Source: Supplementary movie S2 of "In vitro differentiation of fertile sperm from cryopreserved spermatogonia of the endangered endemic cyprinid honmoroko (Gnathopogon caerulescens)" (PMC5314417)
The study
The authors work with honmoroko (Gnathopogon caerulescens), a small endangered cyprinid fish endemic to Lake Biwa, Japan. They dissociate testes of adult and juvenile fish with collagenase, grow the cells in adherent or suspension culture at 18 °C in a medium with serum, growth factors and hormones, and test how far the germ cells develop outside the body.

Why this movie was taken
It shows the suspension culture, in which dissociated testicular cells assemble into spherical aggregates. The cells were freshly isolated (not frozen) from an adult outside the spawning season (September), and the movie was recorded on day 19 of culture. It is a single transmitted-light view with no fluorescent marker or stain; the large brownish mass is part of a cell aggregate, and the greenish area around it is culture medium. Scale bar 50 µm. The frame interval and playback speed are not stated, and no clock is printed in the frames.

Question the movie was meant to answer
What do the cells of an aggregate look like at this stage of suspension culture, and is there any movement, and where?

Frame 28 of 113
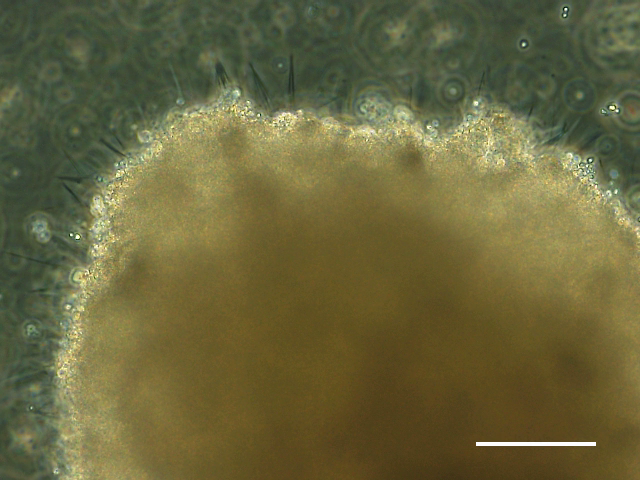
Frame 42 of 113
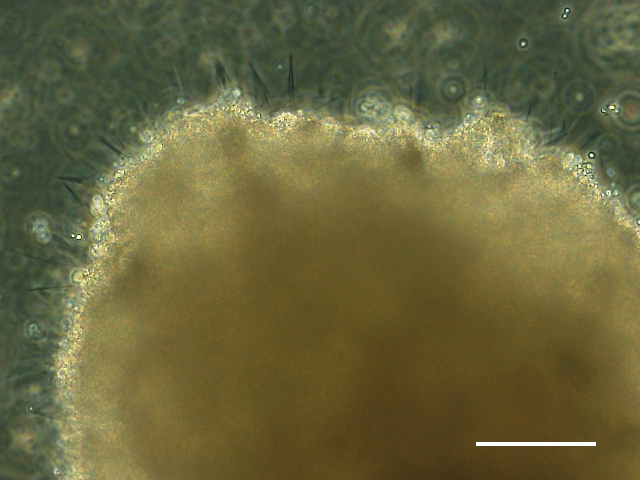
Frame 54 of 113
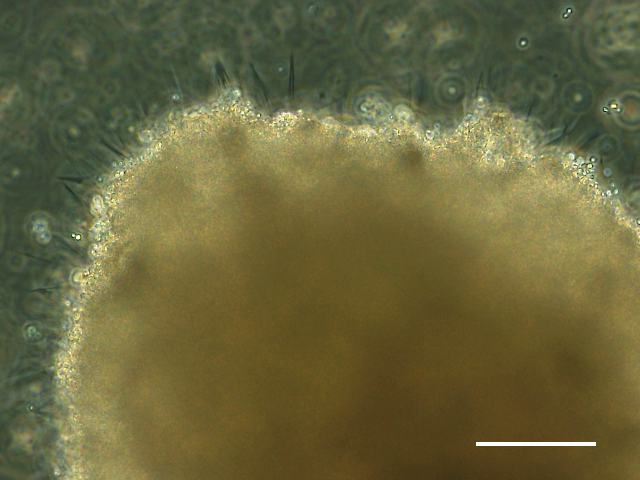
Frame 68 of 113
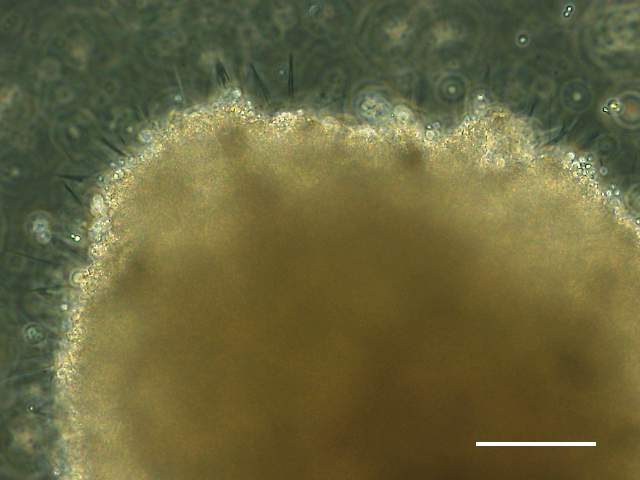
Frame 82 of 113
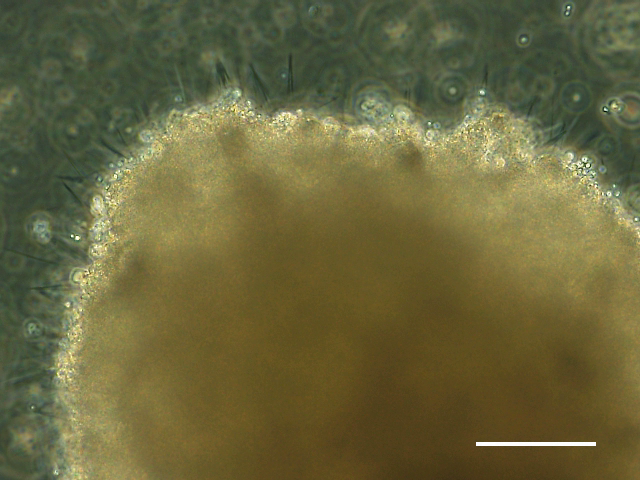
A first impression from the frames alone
A small refractile body travels outward about 10 µm along a flagellum-like bundle, with little backtracking. Seen: between about frames 28 and 113 the sphere leaves the knob and moves outward by roughly 10 µm, in the line of the strands and toward their shared tip. It pauses around frames 97-105, then advances again. The strand tip hardly moves, and out-of-focus bodies a few micrometres to either side shift far less. Inference: the alignment with the strands and the persistent direction suggest that the strands guide or carry it. Candidates are residual cytoplasm or a droplet sliding along a spermatid tail, a particle carried on the flagellar membrane, a body pushed by weak beating, or a sperm head working loose. Established: beads are moved along the flagellar membrane in Chlamydomonas by intraflagellar transport, and spermatids shed excess cytoplasm late in differentiation. Neither process is shown here. The notes treated the sphere as a tethered body; a slack tether explains confinement, but less readily a long, nearly one-way path. A free particle beside the thick top tuft moved inward, so local circulation or diffusion remains possible.

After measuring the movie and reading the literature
Small sphere creeps outward along waving sperm tails
In one cultured clump of fish testis cells, one bright sphere about 2 µm wide moves about 10 µm outward along waving sperm tails and sways with them, but what drives it was not tested and another body nearby moved just as far the other way.

What is missing comes first. Nothing in this file can show whether the sphere is attached to the tails, at what depth it lies, or what it is made of. The one test of cause that could be run went against my favoured explanation.

What is seen is one event: one sphere in one movie. From frame 15 to 113 it moves 10.6 µm outward in a nearly straight line, with little sideways travel and hardly any backtracking; the motion begins before frame 15. The aggregate itself moves 0.2 µm or less. The reported pause is brief, and the visible strand end also advances about 3.5 µm.

Guidance by the tails has fair support. Over the whole movie the sphere's fast sideways wobble follows the strand outward of it in three of three windows, while four other bodies compared with the same signals gave none of twelve. This result is not clean: a first test with a fixed window found nothing, the late third of the movie is weak in the outer windows, and the inner side showed no coupling in the one window that could be computed. Shared wobble could mean attachment or only shared flow.

What drives it is open. I lean to pushing or pumping by the tails (about 38%), because loose bodies elsewhere also drift persistently: of 68 blobs, five moved more than 2 µm outward and three inward, and one travelled 10 µm inward beside the top tuft. That body stayed 4 µm or so to the side of the tuft for half the movie, so long one-way paths occur here without visible contact. Against this view, strand wobble does not predict the sphere's outward speed, the sphere is fastest when the wobble is lowest, and the top tuft hardly beats in the plane. Nearby free bodies moved only a third as far.

A sperm working loose is nearly as likely (27%): the size fits and the paper says sperm detach, though the tail end advances far less than the sphere. Carriage along the tail (17%) is not excluded; the nearest opened paper shows beads carried along Chlamydomonas flagella, with proven attachment and with reversals.

The paper uses the movie only to show motile sperm. Figures 3 and 4 show the aggregates as stills or sections, and the passages read do not mention the sphere. The one comparable movie, S1, has no such mover. The finding is a real, single sighting of a familiar kind. Beads, a focal series and a known frame rate would decide it.

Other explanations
1. A sperm or spermatid working loose, about 27%. For: round, about 1.9 µm; the paper says sperm detach from aggregates; the strand end moves about 3.5 µm outward; wobble shared with the outer strand but not shown for the inner side. Against: the tail end advances much less than the sphere, and strands still seem to run down to the knob. Untested: head or DNA identity.
2. Cargo or residual cytoplasm carried along the tail, about 17%. For: straight path, shared wobble, strand apparently bending to meet the sphere, speed unrelated to wobble; about 0.8 µm/s if S2 ran at the about 7.5 fps implied by S4's clock (inference). Against: shared wobble would also follow from shared local flow; no coupling on the inward side in the one usable window; 200 nm beads on Chlamydomonas reverse direction, this sphere hardly does; the inward mover went 10-11 µm while still 4-5 µm to the side of its tuft for the first half, so long one-way paths occur here without visible contact. Attachment untested.
3. General drift or diffusion, about 13%. For: 5 of 68 blobs moved more than 2 µm outward and 3 of 68 inward; both nearest free bodies went outward. Against: median drift near zero; along/across MSD ratio about 65 at lag 48.
4. Artefact, about 5%: aggregate drift 0.2 µm or less and uniform frame differences; rising contrast leaves some motion in depth possible.

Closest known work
Nearest opened: PMC3679542 (passages). Chlamydomonas: beads bound to the flagellar membrane are carried by intraflagellar transport, with short runs and reversals; cells glide at about 1.5 µm/s. Same: a small body moving along a flagellum. Differs: attachment and motor shown there; alga, paralysed flagella, far smaller beads. Left as new: only one undirected sighting on fish sperm tails, without shown attachment.
PMC13664308 (opened, passages): SPPL2A puncta in growing mouse sperm tails, confined (about 150 nm) with a slight bias away from the cell body. Same: outward bias in developing sperm tails. Differs: internal, nanoscale.
Not opened: PMC3304323, flow around a beating artificial cilium; PMC5510807, beads in flow from beating nasal cilia; PMC10444883, cytoplasmic droplet formation at the sperm neck.

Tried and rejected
Stage drift and splices: rejected. Uniform outward flow: rejected, median near zero. Diffusion alone: disfavoured.
Beat activity as the driver of speed: tested, not supported.
Lateral coupling: first test with a fixed window was null (r=-0.04). Windows that follow the sphere, split in three periods, were mixed: outer windows r 0.44-0.58 in frames 15-50; -0.04, 0.20 and 0.63 in 50-80; 0.18-0.33, not significant, in 80-113; an inner window r=0.37, p=0.03 in 80-113. Whole-movie windows gave 3 of 3 outward and no inward coupling. These were chosen after the null, so they need repeating.
Offset just above the sphere: too noisy before frame 85. The automatic track at (151,104) fades to low contrast and may switch objects, so it is not used as a mover. First script failed.

